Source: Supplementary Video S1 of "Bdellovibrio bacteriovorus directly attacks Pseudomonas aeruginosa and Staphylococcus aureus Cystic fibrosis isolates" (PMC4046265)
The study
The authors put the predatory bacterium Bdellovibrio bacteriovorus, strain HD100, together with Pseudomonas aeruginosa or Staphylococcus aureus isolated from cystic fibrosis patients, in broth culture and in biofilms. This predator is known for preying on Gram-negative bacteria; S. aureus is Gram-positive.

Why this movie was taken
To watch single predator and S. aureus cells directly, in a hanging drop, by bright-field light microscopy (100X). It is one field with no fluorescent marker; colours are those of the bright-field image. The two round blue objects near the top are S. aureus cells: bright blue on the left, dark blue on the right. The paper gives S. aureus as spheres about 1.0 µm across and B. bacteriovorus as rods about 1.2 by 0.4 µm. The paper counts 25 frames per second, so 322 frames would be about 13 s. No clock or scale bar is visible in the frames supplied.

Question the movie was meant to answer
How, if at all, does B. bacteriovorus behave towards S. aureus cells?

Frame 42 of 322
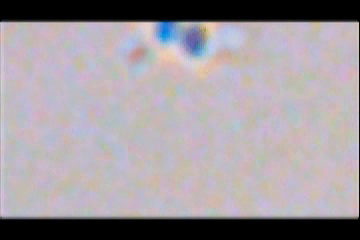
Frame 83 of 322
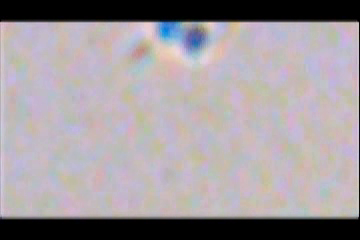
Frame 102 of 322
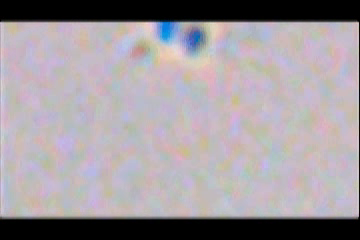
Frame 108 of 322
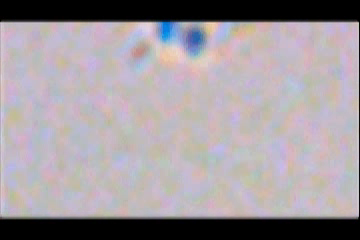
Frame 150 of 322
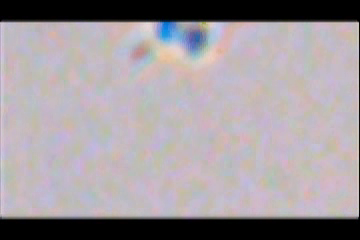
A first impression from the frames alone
A probable predator stays near a Gram-positive coccus for much of the movie, then leaves without visible damage to it. Seen: a rod reaches the outer coccus at about 1 s. A body, or a faint trace of one, is beside or over it for most of the next 11 s. By frame 322 the rod lies about three coccus widths away and the coccus looks as it did in frame 1. Known: the usual prey is Gram-negative, and stable attachment normally leads to entry into the periplasm, which S. aureus lacks. Inference: early, reversible recognition may work on a Gram-positive wall while commitment to invasion fails. Brief external feeding is possible but untested. Identity is uncertain around frames 83-108, so several visits could add up to this dwell.

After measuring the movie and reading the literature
Predator holds a Gram-positive cell, then leaves
In one filmed visit a rod-shaped bacterium, which the authors call Bdellovibrio, stays against a round Staphylococcus cell for about 12 seconds and then swims off, leaving the cell without visible breakage; the paper itself reports this attachment and departure.

Bdellovibrio normally attaches to a Gram-negative cell, pauses, then commits and enters the periplasm. S. aureus offers no such compartment, so a predator that attaches and lets go would fit a search that ends at recognition. Whether that is the cause cannot be tested here: there is no bead, glass or Gram-negative comparison, no viability marker and no species marker.

The observation holds, for one complete visit to one of two cocci. A rod swims past, turns, and is beside the outer coccus by frame 22. With a background built from rod-free frames, a signal is present there for 288 of 295 frame-times to frame 316, with no gap over 2 frames. It is present in 1 of 13 images before arrival and 0 of 4 after departure. Its direction changes by 30 degrees or less in 87% of steps, against 35-47% in six blank rings. This favours one tethered rod. Against it, seven steps exceed 60 degrees, the signal is weaker at frames 80-106 (14 of 18 images), and part of the dwell is under the cropped edge. Contact itself is hidden by the halo.

The coccus does not break. It is not strictly identical: core red falls slightly (p = 0.015). The neighbouring coccus changes as much, which suggests focus, but the authors say it too carried a predator, so it is an imperfect control. Four images follow the departure, and survival is unknown.

Movie2 repeats the dwell and departure, 1 of 1: an end-on rod remains about 41 s at the paper's frame rate, lingers about 8 s in other orientations, and goes, leaving both cocci in place. The lingering suggests that surface effects may contribute.

The source paper describes the main event: hooking, about 11 s of twisting, detachment and departure at about 12 s, with a mean attachment of 185.5 s for other pairs. Figure 2 prints the series. The paper calls it breaching and epibiotic predation. No breach is visible in this movie; support for killing comes from bulk assays and fixed micrographs. Both the authors' reading and the first reader's go beyond these pixels.

Nor is the first reader's idea new. PMC9025206 relates that Bdellovibrio stays on Gram-positive B. subtilis for 1 to 5 min, then detaches, and a review says that the predator may leave during recognition.

So this is a real, already reported attachment and release. What is left is modest: one visited coccus without visible breakage, which gives this movie no support for breaching and does not refute it.

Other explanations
1. Non-specific sticking or confinement near the coccus and surface: about 35% as the cause of the holding. For: no inert control; in Movie2 the rod stays nearby about 8 s when no longer end-on. Compatible with all that is seen.
2. Brief epibiotic feeding or wall breaching, the authors' reading: about 20%. For: end-on rods beside an intact and a collapsed S. aureus, falls in culture turbidity and biofilm, and the small colour change here. Against: the colour change is shared with the neighbour; no breakage seen; the micrograph is fixed material after 24 h, and its untreated panel also contains rough, collapsed-looking cells. Untestable in this movie. The remaining 15% or so is left to separate visits and other causes.
3. Several visits by different rods: about 15-20%. For: the large steps and the weak stretch 80-106, another swimmer crossing at 16-22. Against: longest gap 2 frames, direction ordered even in 80-106. Fluorescent tracking would be needed.
4. The rod is not Bdellovibrio (for example carried-over P. aeruginosa): about 10%, a separate question. For: visible length about 50 px, about 1.7 µm by my reading of the figure scale bar, against 1.2 µm stated. Against: blur lengthens rods; the stock was filtered three times and plated.
5. Focus or compression artefact: under 3% for the dwell (blank rings carry the same compression); likely for the colour change of the cocci (Movie2 cocci shift together with focus).

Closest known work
PMC4046265 (opened; source) is nearest: the same cell, dwell and detachment; it differs in calling it predation.
PMC9025206 (opened): reports, from an earlier study, that Bdellovibrio collides with Gram-positive B. subtilis, stays attached 1 to 5 min, then detaches to search for prey. Same behaviour, other species, longer dwell. The primary study (apparently Hobley et al. 2006, its reference 12) was not opened; a check tried a guessed id and failed, so this is second-hand.
PMC10482364 (opened): review; after adhering, the predator may leave or commit. General.
PMC11003981 (opened): mutants stalled on, or killing without entering, Gram-negative prey; differs in strain and prey.
PMC10769870 (opened) and PMC6232129 (opened): the searched passages gave nothing on Gram-positive release.
Im et al. 2018, title only as cited in PMC9025206, not opened: HD100 'benefits energetically from Staphylococcus aureus biofilms without predation'.
Left as new: only the measurement that this one visited coccus shows no visible breakage and no change beyond one its neighbour shares.

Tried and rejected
First occupancy test rejected: its background contained the rod and gave 6 of 13 positives before arrival; replaced by a check. My earlier statement that the coccus differed by no more than its scatter was too strong: core red fell with p = 0.015, though the neighbour changed as much. Far-field count of passing swimmers returned mostly compression noise, so traffic was not measured and the chance of successive visitors could not be estimated. First Movie2 tracker picked up halo and neighbouring coccus; the restricted one has its near-radius at the mask limit in most frames before 1036, so it shows presence, not contact. Movie2 before/after comparison of cocci failed: focus changed near frame 860-930 and only 2 sampled images in the window follow departure.

